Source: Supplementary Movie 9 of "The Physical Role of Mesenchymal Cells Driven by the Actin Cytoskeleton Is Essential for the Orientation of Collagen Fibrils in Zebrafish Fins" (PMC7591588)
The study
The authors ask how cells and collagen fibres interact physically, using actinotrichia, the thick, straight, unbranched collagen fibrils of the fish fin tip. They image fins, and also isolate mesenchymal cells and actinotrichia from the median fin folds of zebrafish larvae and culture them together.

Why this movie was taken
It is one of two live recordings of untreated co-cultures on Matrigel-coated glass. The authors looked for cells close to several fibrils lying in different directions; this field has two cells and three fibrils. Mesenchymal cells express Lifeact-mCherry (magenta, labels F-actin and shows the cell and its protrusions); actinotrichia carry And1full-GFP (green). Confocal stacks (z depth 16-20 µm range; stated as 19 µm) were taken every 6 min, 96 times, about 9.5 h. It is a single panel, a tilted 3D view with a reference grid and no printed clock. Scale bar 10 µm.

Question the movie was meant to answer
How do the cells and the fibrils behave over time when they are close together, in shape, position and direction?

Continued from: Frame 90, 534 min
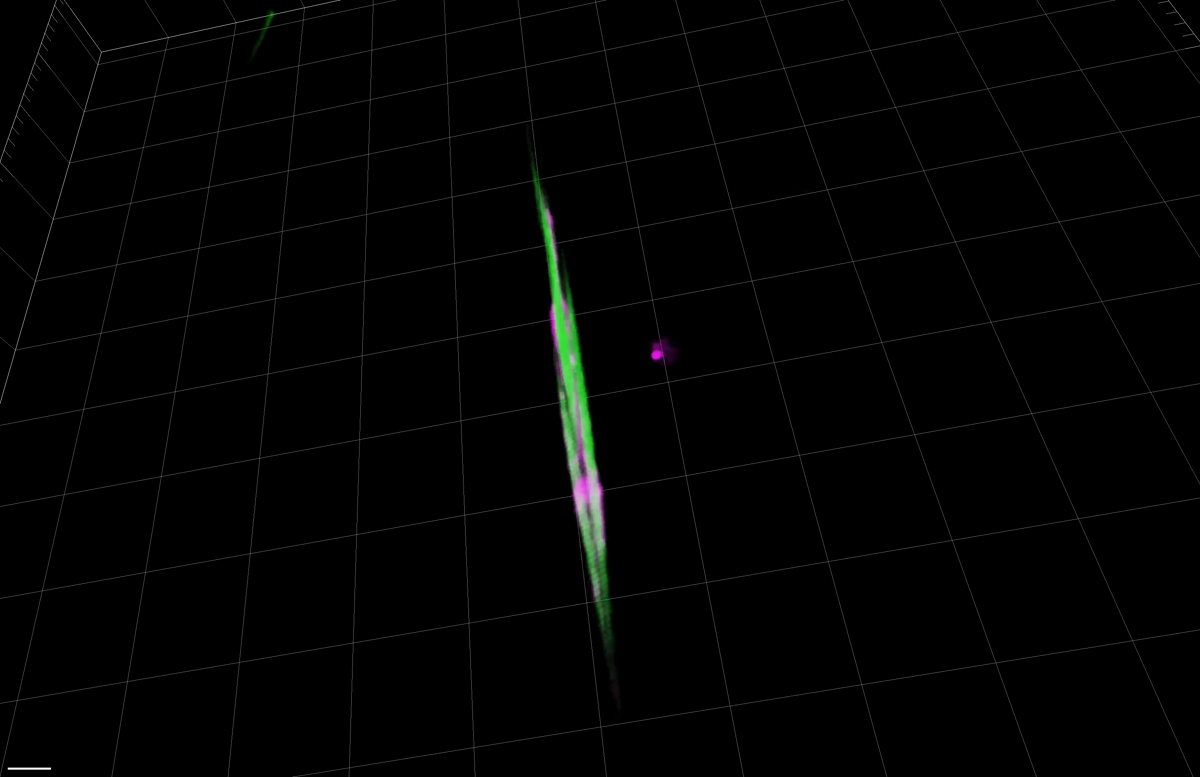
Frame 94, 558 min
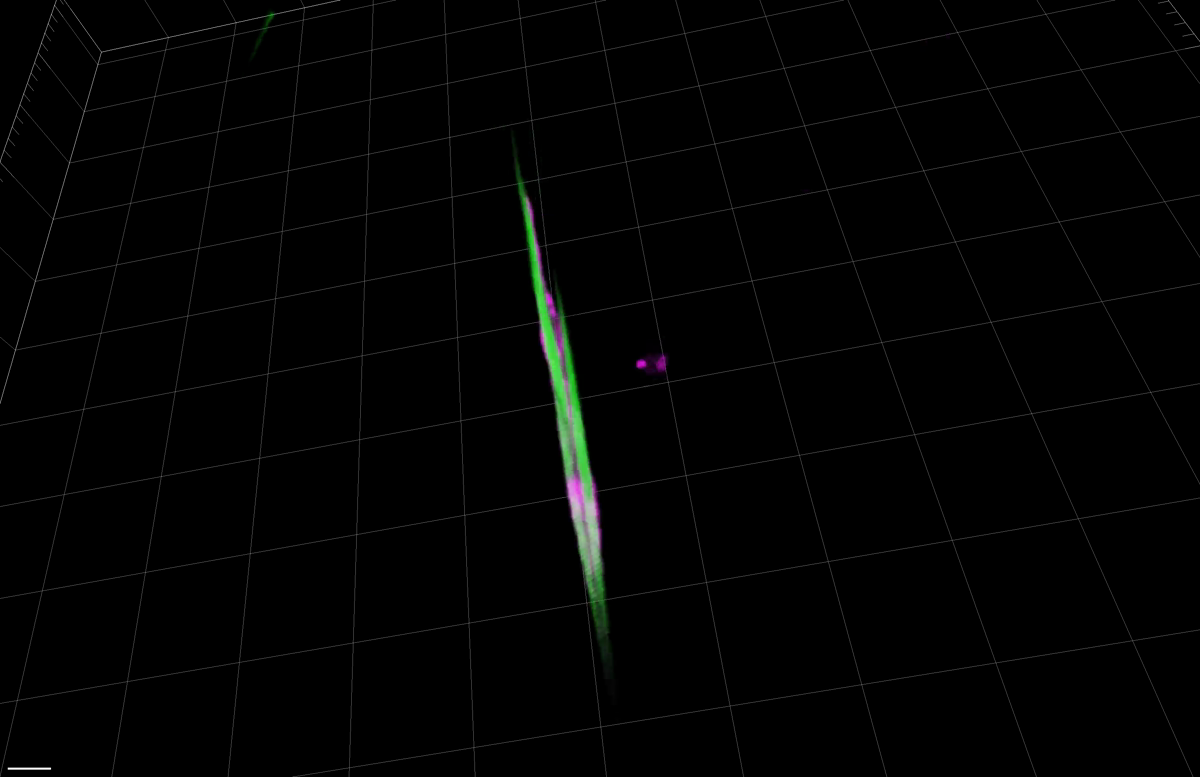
The upper cell is probing along its collagen again, renewing the reach I described as withdrawn at 534 min. Its Lifeact strand on the longer rod looks shorter or hidden at 540 min, then lines the rod again by 552, ending about 5 µm nearer the rod's tip than at 534. Repeated actin-driven protrusion is plausible at this speed. However, Lifeact also moves from the rod's outer flank into the groove as the fork closes and reopens, so rolling may hide and reveal the strand. My interpretation of adhesion failure is therefore weaker.

The bundle turns slightly: its upper end swings about 4 µm while the lower end shifts less and the distant fibril stays put. Both cells move with it, fitting a retained grip on collagen.

The lower cell keeps its place as its compact Lifeact band becomes more elongated along the rods, probably through cortical remodelling. The cell-collagen bundle remains narrow and aligned, unlike the starting X, while the cells' local contacts continue to change.

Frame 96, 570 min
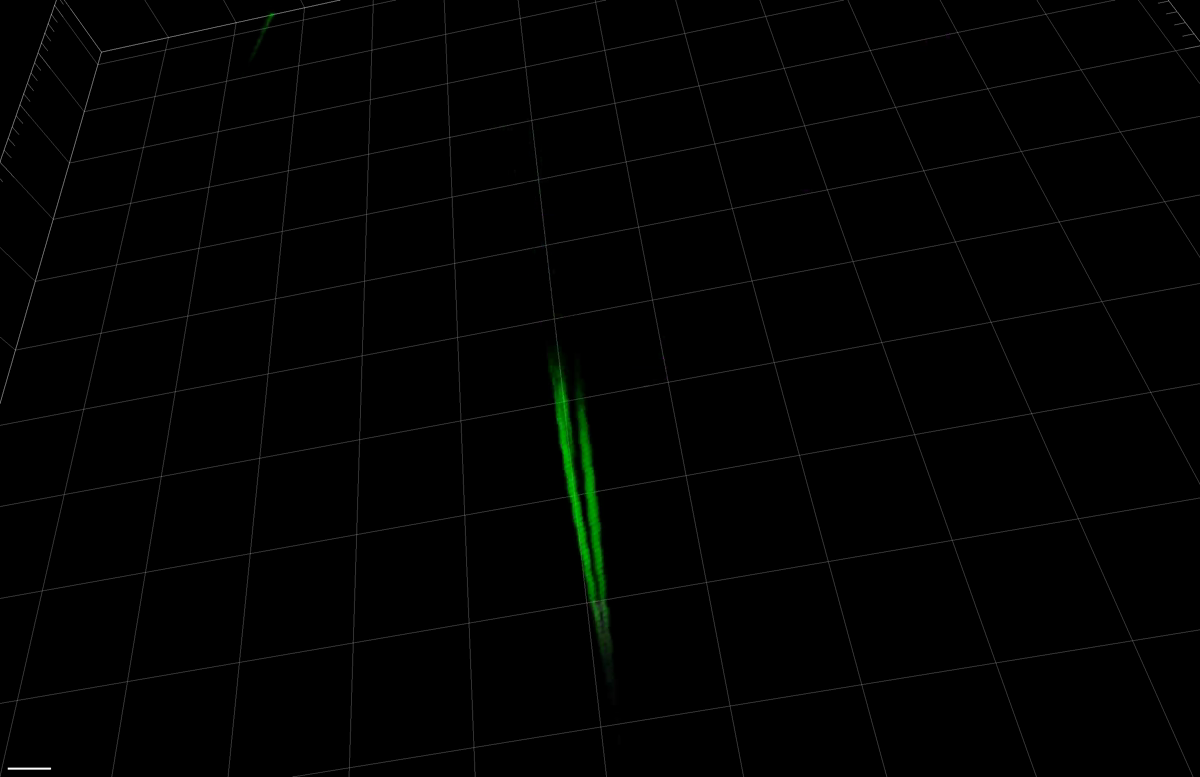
The cells and collagen stay together as an aligned bundle to the last complete view at 564 min, with only small local changes. By then the upper cell's Lifeact strand has drawn back about 5 µm from the longer rod's tip, while Lifeact swells on both flanks near the fork. The cell is probably shortening its probe and shifting cortex back over the collagen, although rolling could contribute. The lower cell keeps its place, with Lifeact lining a little more of one flank.

The sudden loss of all Lifeact and of the bundle's upper And1 signal at 570 min most likely reflects an incomplete final stack, so it is not evidence of cell death, detachment or collagen breakdown. The remaining And1 shows distinct, nearly parallel strands, so the rods are aligned without having fused. Two strands now run close to the bundle's lower end, where one rod tapered alone at the start, so the rods have also come to overlap more along their length.

Over the recording, early closure of the X fits cells pulling and pivoting stiff fibrils, which in turn guide the cells' elongation. Force itself was not measured, and rolling and drift complicate later movements.

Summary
Fin-fold mesenchymal cells and actinotrichia shape each other: the cells probably adhere to the stiff collagen rods and pull with actomyosin, while the rods give them an axis along which to spread. At 0 min the lower cell spans crossing fibrils and the upper cell sits as a dome on one long rod. By 6 min the angle of the lower cell's X has fallen by nearly half, and by 24 min the long rods form almost one bundle past both cells. The rods pivot with little bending, so small pulls near the crossing could sweep their tips far. Their fork then reopens and closes repeatedly. The upper cell moves nearly 20 µm toward its neighbour by 48 min, partly along the rods and partly with them. The lower cell first shifts down the bundle without lengthening, then lengthens at 60-144 min. The upper cell spreads into a thin strand between the rods from about 220 to 330 min. At 330-342 min the bundle's upper half swings about its nearly stationary lower end. Later the shorter-tipped long rod slides along the bundle, and the upper cell extends and withdraws Lifeact-rich probes. Signal loss at 570 min is most likely an incomplete stack.

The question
The movie answers this partly. Position and direction are clearest: three fibrils lying in different directions at 0 min become closely packed and nearly parallel, mostly by 24 min, and remain so at 390 and 564 min despite swings of the free tips of up to about 10 µm. The frames at 0, 6, 24 and 42 min show this best. Cell shape also changes: the branched lower cell becomes a spindle by 42-144 min, and the domed upper cell becomes a strand by 300 min. The rods stay essentially straight, apart from slight or brief bends. Cell pulling is the best explanation for the early closure, but force was not measured, there is no cell-free control here, and rolling in a tilted projection, or drift, could contribute. In the companion recording of one cell and two fibrils, the rods stay widely splayed for nearly 7 h and close at about 410-530 min, as the cell's Lifeact spreads onto the second rod. That favours cell contact over passive drift, without proving it.

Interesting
First, the fibrils close within minutes, whereas the upper cell flattens only hours later, after the fork narrows. Contact with collagen on two sides may promote spreading. I am moderately sure of the order but not of the cause, since rolling could hide the dome. Placing cells on single or paired fibrils, with isotropic 3D imaging, would test it.

Second, the rods seem to slide past each other once aligned. The shorter-tipped rod's free end recedes by roughly 30-40 µm over the recording, mostly after 300 min, and a second strand appears near the bundle's lower end by about 390 min. The cells may pull one rod along another, packing them side by side. My confidence is moderate for some sliding and low for its amount and cause, because And1 fades and tips can tilt out of view. Photomarked rods, labelled adhesions and integrin or myosin inhibition would help.

Third, the upper cell's strand advances along the longer rod at 450-462 min, shortens by 534 and reaches again by 552. This may be repeated probing of the collagen. My confidence is low to moderate, because rolling can hide the strand. Faster imaging with a membrane marker, and Arp2/3 or formin inhibition, would separate protrusion from rotation.

